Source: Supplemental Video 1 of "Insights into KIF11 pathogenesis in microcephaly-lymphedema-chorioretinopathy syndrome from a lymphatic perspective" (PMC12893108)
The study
Variants in KIF11, which encodes the mitotic kinesin EG5, underlie a syndrome that can include lymphedema. The authors study what EG5 does in lymphatic endothelial cells, partly by blocking it with the inhibitor ispinesib.

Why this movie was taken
It belongs to a wound healing assay in which single cells are tracked in cultures given 0.01% DMSO (control) or 50 nM ispinesib. The cells are primary human dermal lymphatic endothelial cells in culture. Imaging is label-free phase contrast: background black, cells grey to white, no fluorescent marker. Single panel; the cell-free gap is the wound. The frames do not name the treatment; from the order of the legend and files this is probably the DMSO control, but that is not certain. The printed clock, read as h:min:s, runs from 00:00:00 to 23:11:55, about 6 min per distinct image; the legend instead says 10 min intervals for 15 hours. Scale bar 200 µm.

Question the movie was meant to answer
How do the cells at and behind the wound edges behave over time, and what happens to the gap?

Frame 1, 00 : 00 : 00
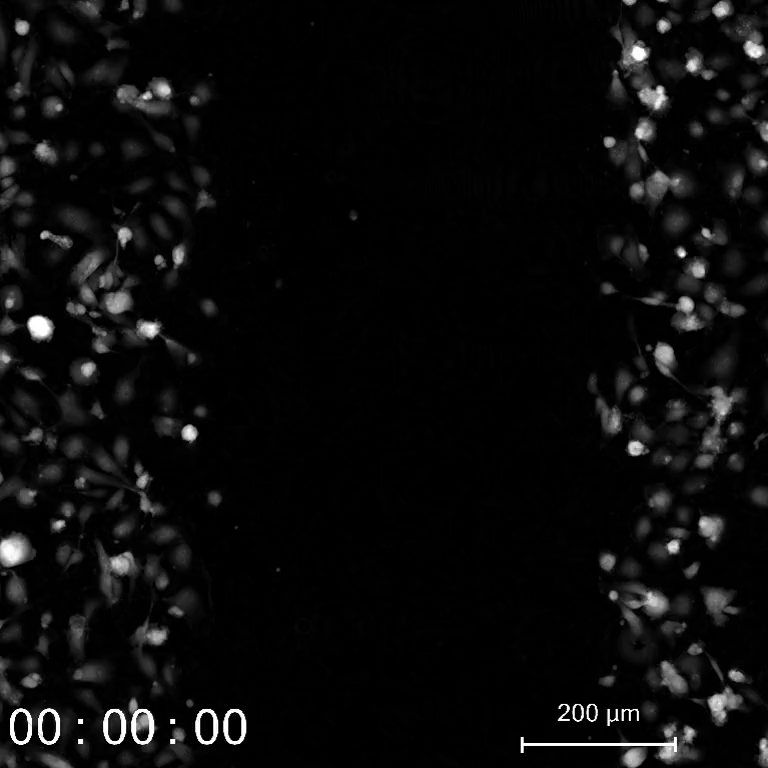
Lymphatic endothelial cells normally form the thin, single-cell lining of lymphatic vessels, joined by VE-cadherin-based junctions. When that sheet loses its neighbours on one side, the edge cells typically polarise: Rac-driven actin pushes a lamellipodium into the free space, integrins grip the substrate, actomyosin pulls up the rear, and junctions pass the pull to the followers. EG5 slides antiparallel microtubules apart to build the bipolar spindle, so blocking it should arrest dividing cells as rounded figures. Whether it also affects migration, through interphase microtubules, is what tracking single cells can test. The treatment is not named: file order suggests the DMSO control, but that is weak evidence. Cells that round and soon cleave would point to control, spheres that persist uncleaved to ispinesib.

At time zero the two populations face each other across roughly 500 µm of almost empty substrate, and closure has not begun. The margins are uneven, with a few isolated cells just ahead of them and no broad lamellipodia discernible, although very thin ones could escape this contrast. Behind the edges, flat, dim, spread cells mix with compact bright ones, some clustered or trailing thin processes, so the layer looks heterogeneous rather than a uniform cobblestone. The bright cells are probably thicker and rounded; one frame cannot separate mitosis from poor attachment, stress or death, and the ragged outlines of several argue against calling them all mitotic.

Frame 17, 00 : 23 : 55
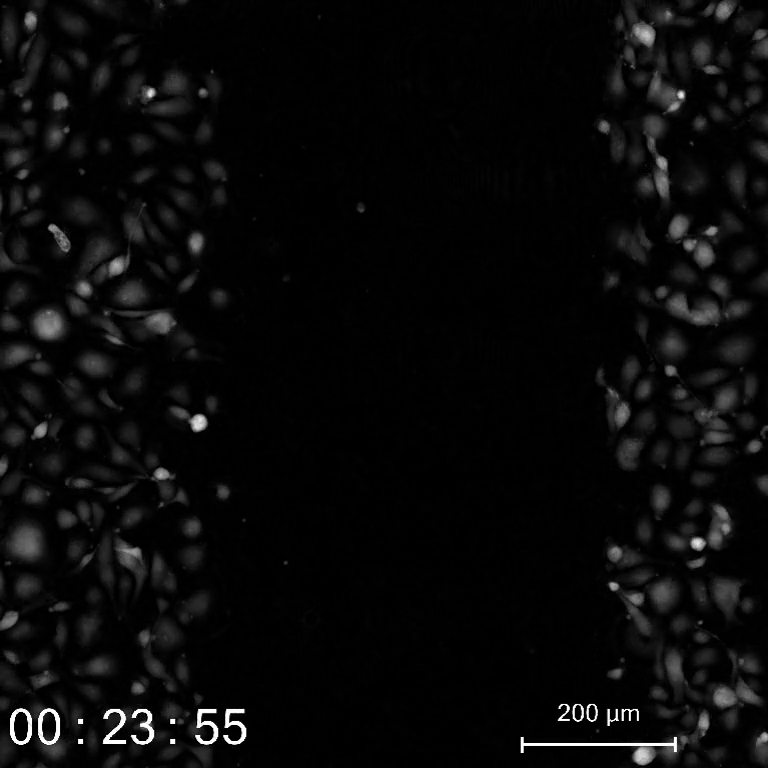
The lymphatic endothelial cells are mainly re-spreading rather than closing the wound. Many compact, ragged cells behind both margins smooth out, widen and dim within 24 minutes, as expected when a cell flattens and becomes optically thinner, and the clusters loosen into separate ovals and spindles lying closer to their neighbours. Two large rounded cells behind the left margin flatten gradually without cleaving, which argues against their having been in division. This supports the earlier suspicion that most bright cells were contracted or poorly spread.

The cells are probably recovering from wounding or handling: contractility relaxes while integrin adhesions and Rac-driven actin extend their edges. One margin cell stays rounded and changes outline, perhaps blebbing; its state is unresolved.

The gap remains about 500 µm. Debris and isolated cells shift together by about 10 µm, so the left edge's apparent advance is mostly stage drift.

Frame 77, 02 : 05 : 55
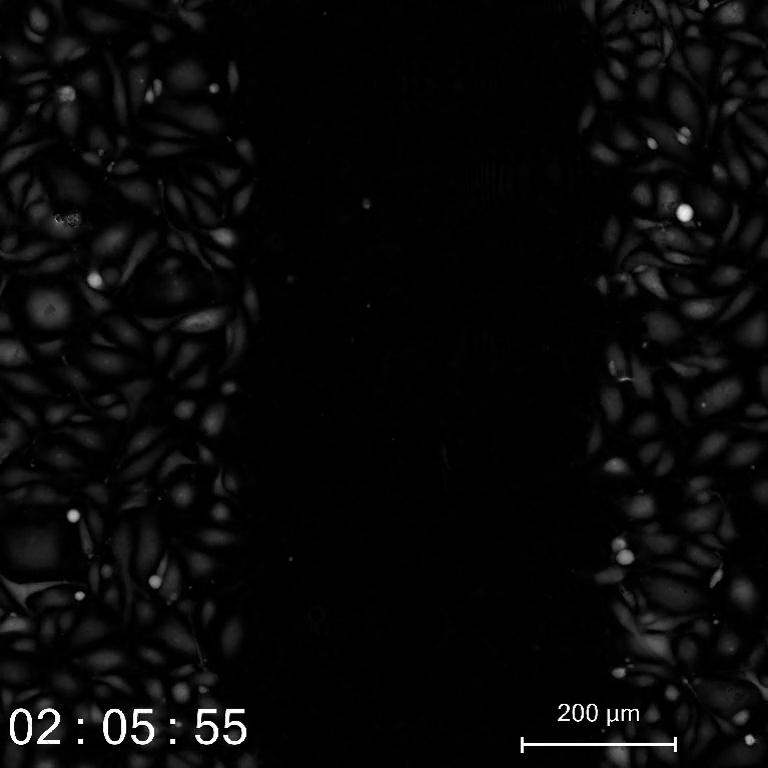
The lymphatic endothelial sheet has begun to close the wound. Measured against debris fixed to the substrate, the left margin advances about 30 µm and the right about 20 µm in 1.7 hours, narrowing the gap to roughly 450 µm. Cells also keep flattening behind both margins, and many become spindle-shaped and fit closely together, so the early advance probably combines spreading with migration. The layer catches up with cells that sat just ahead of the left margin. Several edge cells lie along the wound rather than pointing into it, suggesting they are not yet strongly polarised leaders; lamellipodia may be too thin to see.

The unresolved rounded margin cell flattens between about 01:12 and 01:30 without visible cleavage, which argues against death. Behind the right margin, another cell is rounded by 00:42 and remains so, over 80 minutes later. It could be in prolonged mitosis, poorly attached or dying, and alone it does not identify the treatment.

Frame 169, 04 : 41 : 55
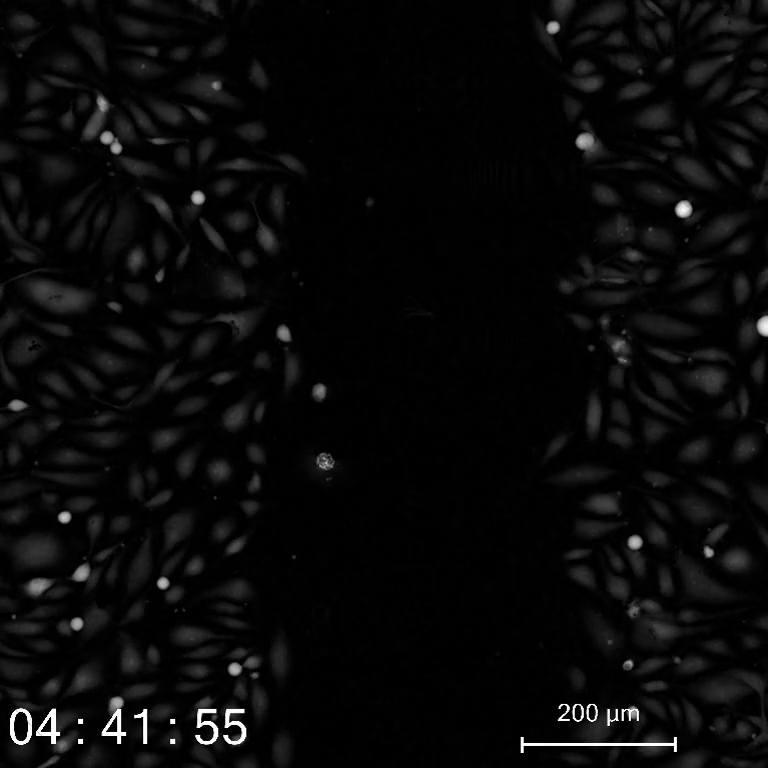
Both lymphatic endothelial margins now advance at similar rates, about 40 µm each in 2.6 hours (roughly 16 µm/h), narrowing the gap to about 375 µm. Migration probably now contributes more than spreading, since most cells had already flattened. Tapered edge cells increasingly extend into the space, and many followers behind them lie along the direction of advance. The margins stay mostly continuous, consistent with junctions transmitting pull, although junctions are not visible here.

Rounded cells have also become more numerous. One adjoining pair behind the left margin forms as two neighbours round in succession, not by cleavage. The cell behind the right margin has now stayed round for about four hours, much longer than a typical mitosis, and barely moves as the sheet advances. Prolonged mitosis, poor attachment and death remain possible. If several are arrested mitoses, they would favour ispinesib, so a control assignment becomes less secure. Another rounded cell behind the left margin re-spreads, so rounding alone does not prove arrest.

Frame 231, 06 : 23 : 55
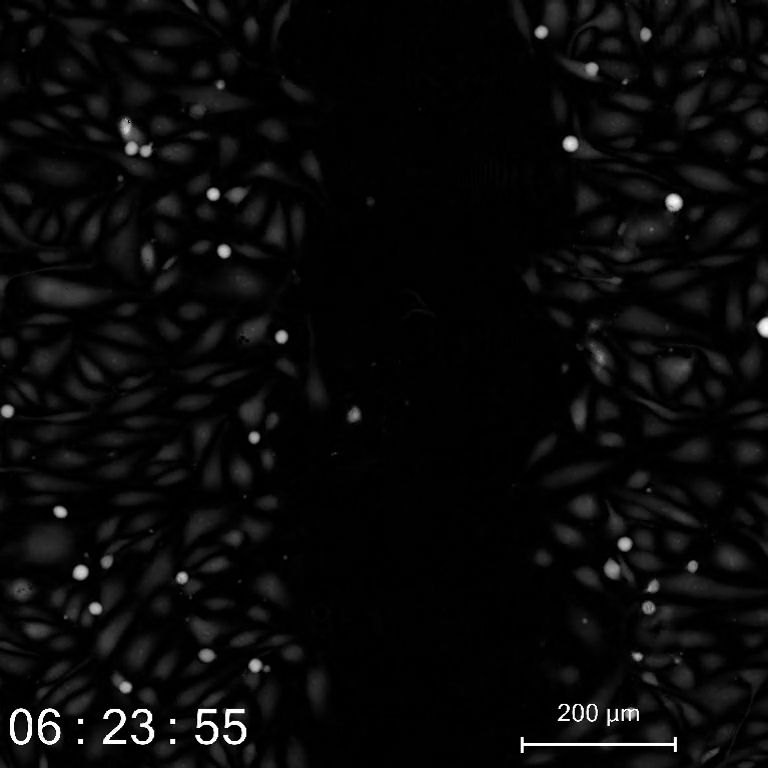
The lymphatic endothelial sheets keep migrating at about 20 µm/h each, narrowing the gap to roughly 300 µm, while rounded cells accumulate within them. About ten more are round than at the start of this interval, mostly through spread or spindle-shaped cells rounding up one by one. Several that were already round stay so throughout, without clear cleavage or daughter pairs. Those behind the left margin are carried forward with their neighbours, so they probably remain attached.

This pattern fits EG5 inhibition: cells entering mitosis at different times form monopolar spindles and are held by the spindle checkpoint, while interphase neighbours keep crawling. The ispinesib assignment now seems more likely than control, although stress or detachment cannot be excluded without chromosome or spindle labels.

A compact cell ahead of the left margin moves about 55 µm farther into the gap, outpacing the sheet, so it can probably migrate without neighbours. The granular body below it, probably a dead cell, lifts off after 05:11.

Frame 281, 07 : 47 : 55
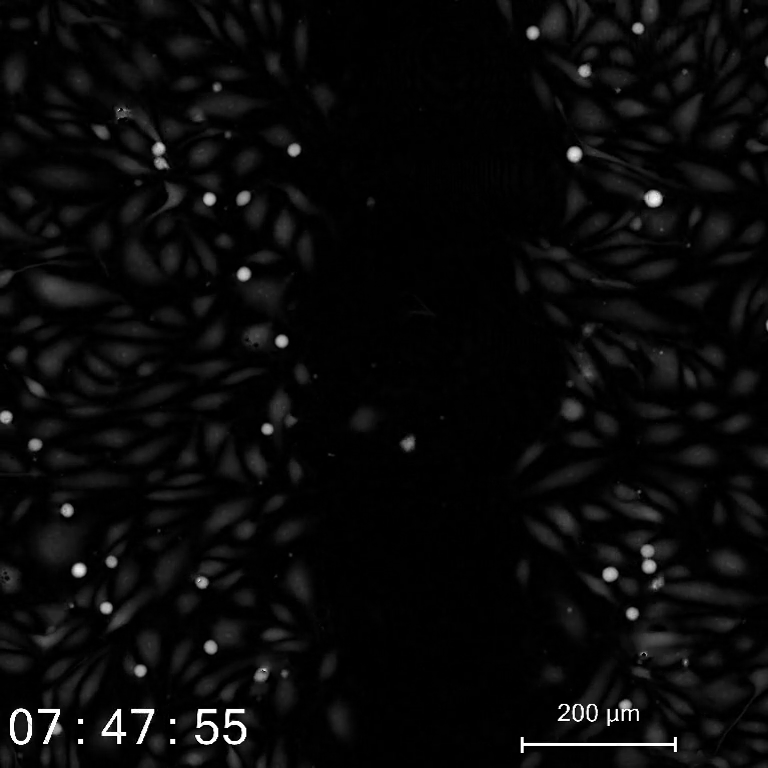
The sheets keep migrating, and the left margin now releases a single cell into the wound. The elongated edge cell loses contact with its neighbours by about 07:06 and travels roughly 75 µm, probably because its traction overcame its junctions. The compact cell ahead of it covers about 80 µm, near 55 µm/h, against roughly 15 µm/h for the margins, so free cells can outrun the sheet. The gap narrows to about 270 µm.

Most rounded cells persist throughout and a few join them. One left-margin spindle rounds between 06:54 and 07:36 and falls back about 25 µm, as expected if it gives up adhesions and traction. Two touching spheres behind the right margin are neighbours, not daughters: one is already round at 06:24, and the spread cell lying against it rounds up by about 07:29. Others in the sheet also stay single, so prolonged mitosis and EG5 inhibition remain favoured but unproven. A rounded cell near the left margin looks granular only at the end of this interval, too briefly to read as death.

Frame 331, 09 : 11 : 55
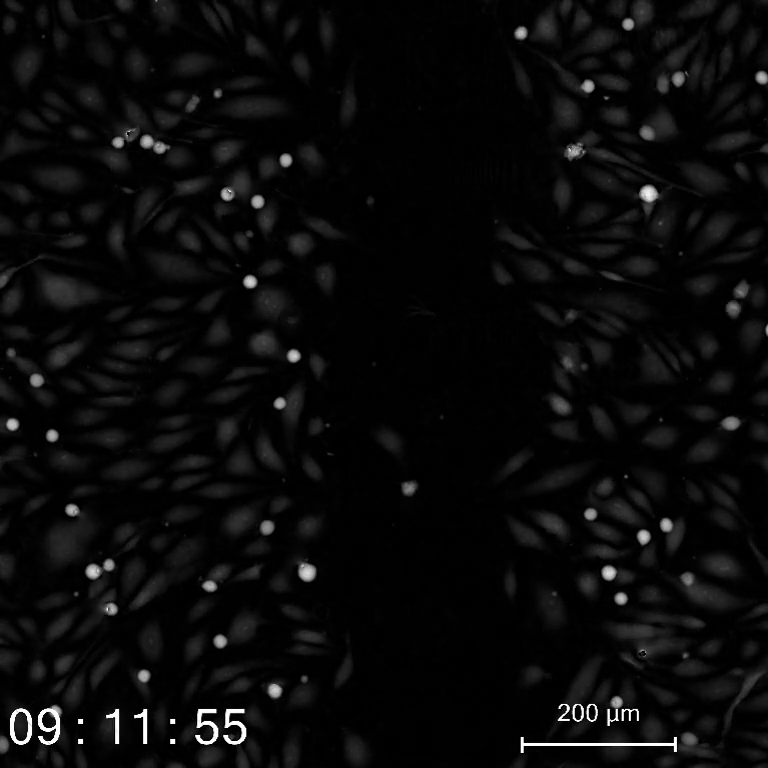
The lymphatic endothelial sheets keep closing the wound, each margin advancing about 25 µm (near 17 µm/h) and leaving roughly 220 µm, while more of their cells stop crawling and round up. Round cells rise from nearly 30 to nearly 40. A large, flat edge cell on the left contracts into one bright sphere between about 08:29 and 08:59, so even front-row cells probably enter mitosis and give up traction; its neighbours carry on.

One cell does divide. Deep in the right sheet a spread cell shortens into a bright oval by about 08:54, shows a narrow band across its middle, probably the metaphase plate, and has cleaved into two bodies by 09:12. It needs only about 25 minutes and never becomes a sphere, unlike the many cells that stay round for hours, so any EG5 block is incomplete or this cell escaped it. The two touching neighbours behind the right margin separate and both stay round, consistent with arrest.

A round cell at the right margin turns ragged after 08:41, perhaps blebbing toward death or leaving arrest.

The compact free cell travels about 60 µm along the wound rather than across, suggesting persistent migration without guidance from the opposite sheet.

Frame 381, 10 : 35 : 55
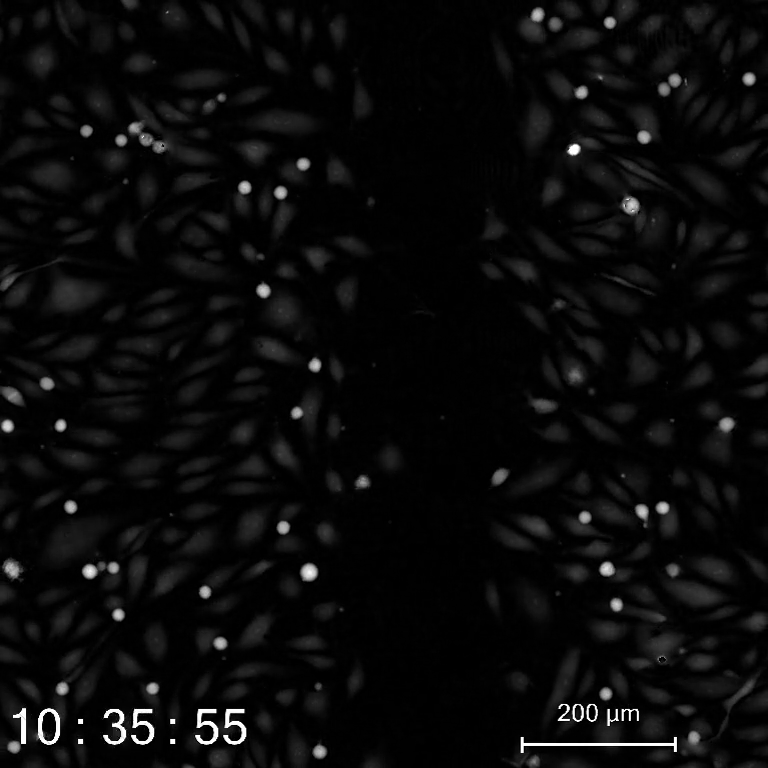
The lymphatic endothelial sheets keep closing the wound, the left margin advancing roughly 20 µm and the right about the same, which leaves about 185 µm, but the round cells among them are starting to diverge in fate. Many ride forward with their neighbours as smooth single spheres and a few more round up, still fitting a long mitotic arrest. The ragged cell at the right margin has condensed by 09:23 into a small, very bright sphere, and raggedness followed by shrinkage favours apoptosis over escape from arrest. The largest round cell nearby turns irregular without clearly re-spreading.

The two daughters deeper in the right sheet flatten by about 10:00 and lie apart as ordinary spread cells, so this division succeeded. At least one cell could therefore still build a working bipolar spindle, and EG5 inhibition, if present, is not complete in every cell; the many long-lasting spheres still favour it.

The compact free cell turns back about 60 µm and almost reaches the left sheet, confirming that free cells are not steered across the gap.

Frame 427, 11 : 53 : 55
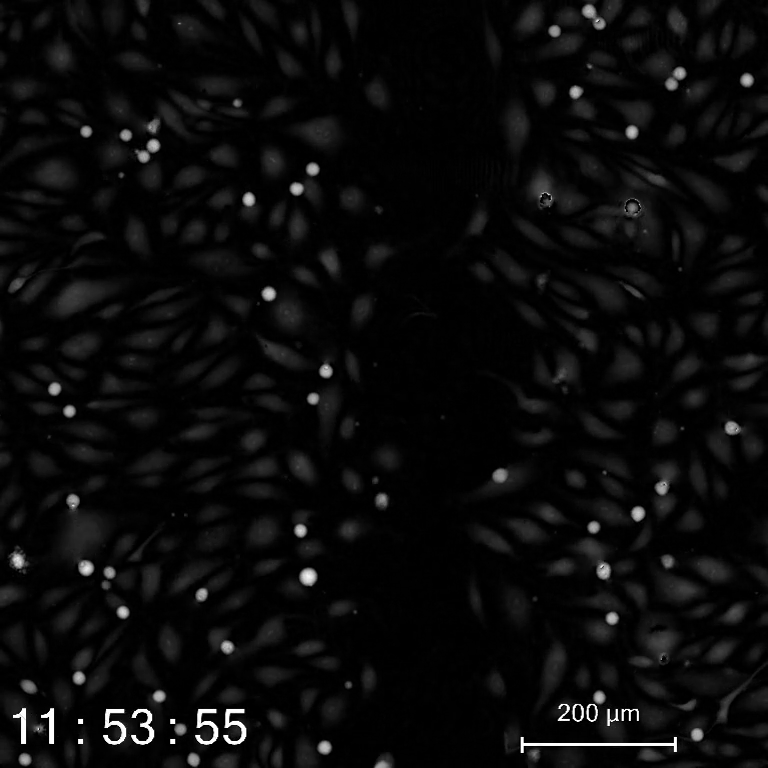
The lymphatic endothelial sheets keep closing the wound at nearly 20 µm/h each, leaving about 140 µm, while their round cells stop accumulating. Their number stays roughly constant in the forties, so cells entering the round state are probably now balanced by cells leaving it, dying or drifting out of view. Most remain smooth single spheres with no visible cleavage, still favouring prolonged mitotic arrest under EG5 inhibition.

Spread edge cells do the advancing. On the right, one sends a long, curved process into the gap, and another extends its tapered front past a neighbour that has become round and barely moves, as expected if rounding removes traction.

The bright shrunken cell behind the right margin shifts about 75 µm, much farther than its neighbours, so it is probably loosely attached and dying. It and the nearby large round cell become dark-rimmed, but a left-sheet cell shows that rim briefly and looks smooth again 12 minutes later, so this is probably a thickness or focus effect, not evidence of death by itself.

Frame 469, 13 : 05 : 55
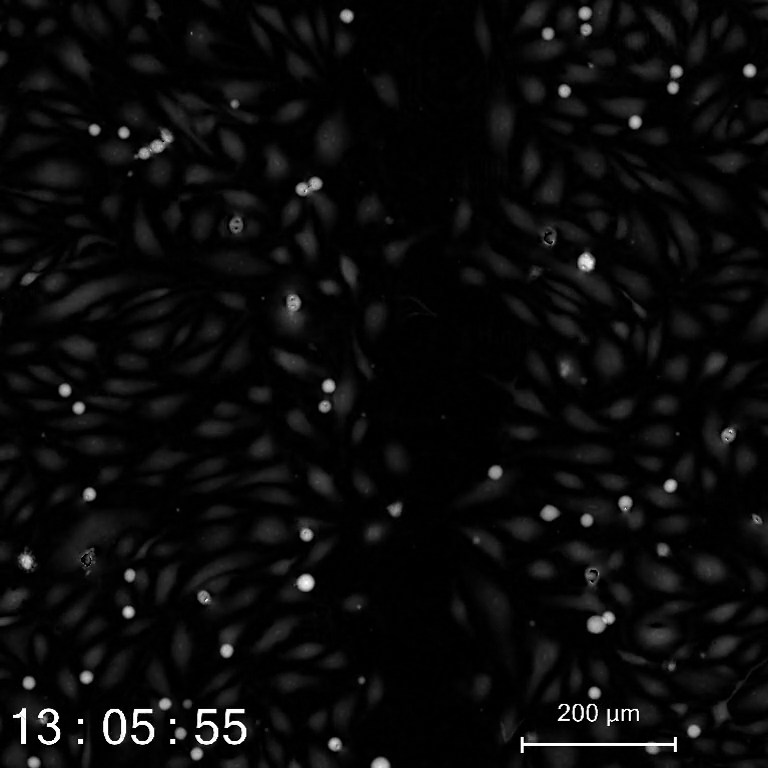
The lymphatic endothelial margins keep crawling, each advancing about 15 µm and leaving roughly 120 µm, although some opposing edge cells are closer. Flattened cells still do most of the advancing. The curved process on the right shortens, so exploratory extensions need not become lasting footholds.

A long arrest ends in violent blebbing. In the left sheet, a sphere that had been round since about 05:00 is smooth until 12:10, erupts into ragged lobes by 12:21 and sheds small fragments by about 12:56, the clearest sign of apoptosis so far, after roughly seven hours round and without cleaving.

Rounding continues: a right-margin follower draws its ends in around 12:41, and deeper in that sheet a large flat cell rounds beside an already round one, so this touching pair is not a division. Many spheres persist, still fitting arrest under EG5 inhibition.

Other round cells are losing their hold. The largest, on the right, jumps about 85 µm between 12:17 and 12:29, far too fast for crawling, so it has probably detached and rolled. It alternates between dark-rimmed and bright, so the rim alone cannot prove death.

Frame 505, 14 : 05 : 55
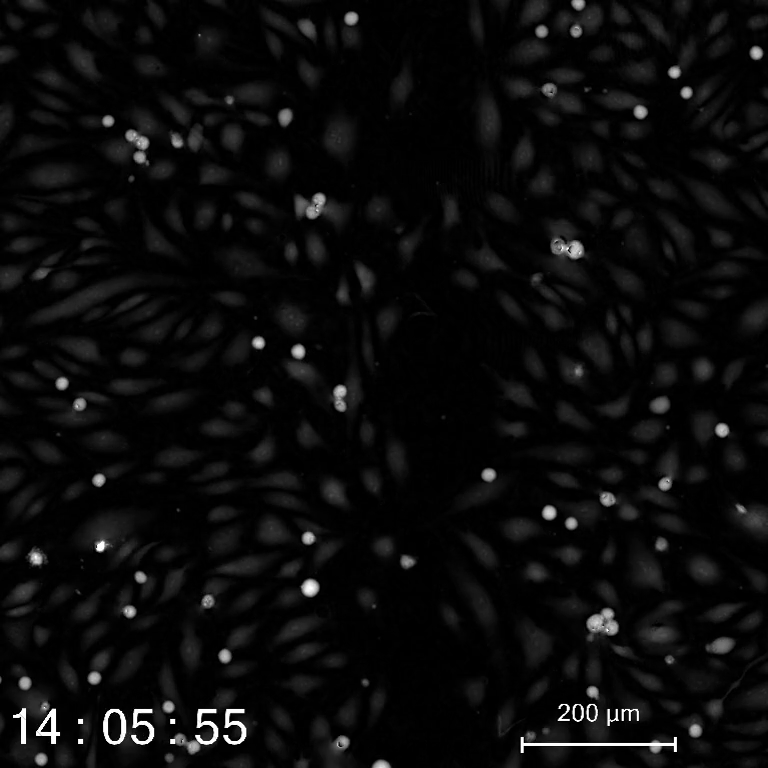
The lymphatic endothelial sheets keep crawling, each margin advancing about 10 to 15 µm and leaving roughly 100 µm. The closest opposing cells are within a few tens of micrometres, with no clear, lasting contact.

Meanwhile, more round cells lose their grip. Two dark-rimmed cells behind the left margin end up about 60 and 150 µm away, moving mostly before 13:35 and then sitting still as smooth spheres. Crawling at that speed is implausible, so they were probably loosely attached and rolled, then settled. This links the dark rim to lifting or focus rather than death. A compact cell at the left front also shifts about 70 µm in one burst.

On the right, another dark-rimmed cell joins a round pair, so touching spheres can form by collision, not only division.

One left-sheet spindle rounds by 13:23, and most other spheres persist uncleaved, still favouring mitotic arrest under EG5 inhibition. The left-sheet cell that erupted at 12:15 shrinks to a small, very bright body with loose fragments around it, supporting death.

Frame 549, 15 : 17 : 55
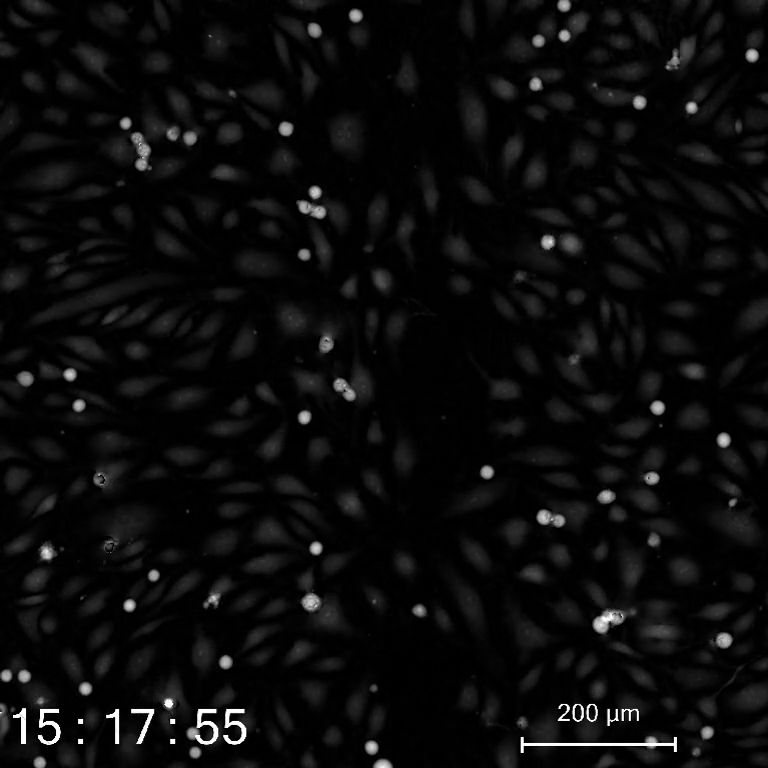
Long-rounded cells now leave arrest by two different routes. In the right sheet, the largest sphere, round since about 00:30, dims and widens from 14:36 and is a flat oval by about 15:12, without cleaving. About 14 hours round and then a return to the spread shape fit mitotic slippage, and show that such a cell is not necessarily dead.

Others bleb. In the left sheet, a sphere smooth at 14:05 turns lobed and ragged by 14:17, pulls back into a compact body by 14:41, then develops a dark rim without re-spreading. Violent cortical contraction could produce this in apoptosis. A granular cell elsewhere in that sheet breaks into an irregular, lobed body by about 15:05, stronger evidence of death, and a round cell in the right sheet ends ragged too. Spindle and caspase activity are unseen.

Spread cells still round up singly, so entry continues and the round population stays roughly constant.

The margins advance about 10 µm each, leaving roughly 80 µm, and opposing cells nearly interleave in the upper wound. The compact cell at the left front jumps about 110 µm along the wound between 14:47 and 15:05, so it is probably loosely attached rather than crawling.

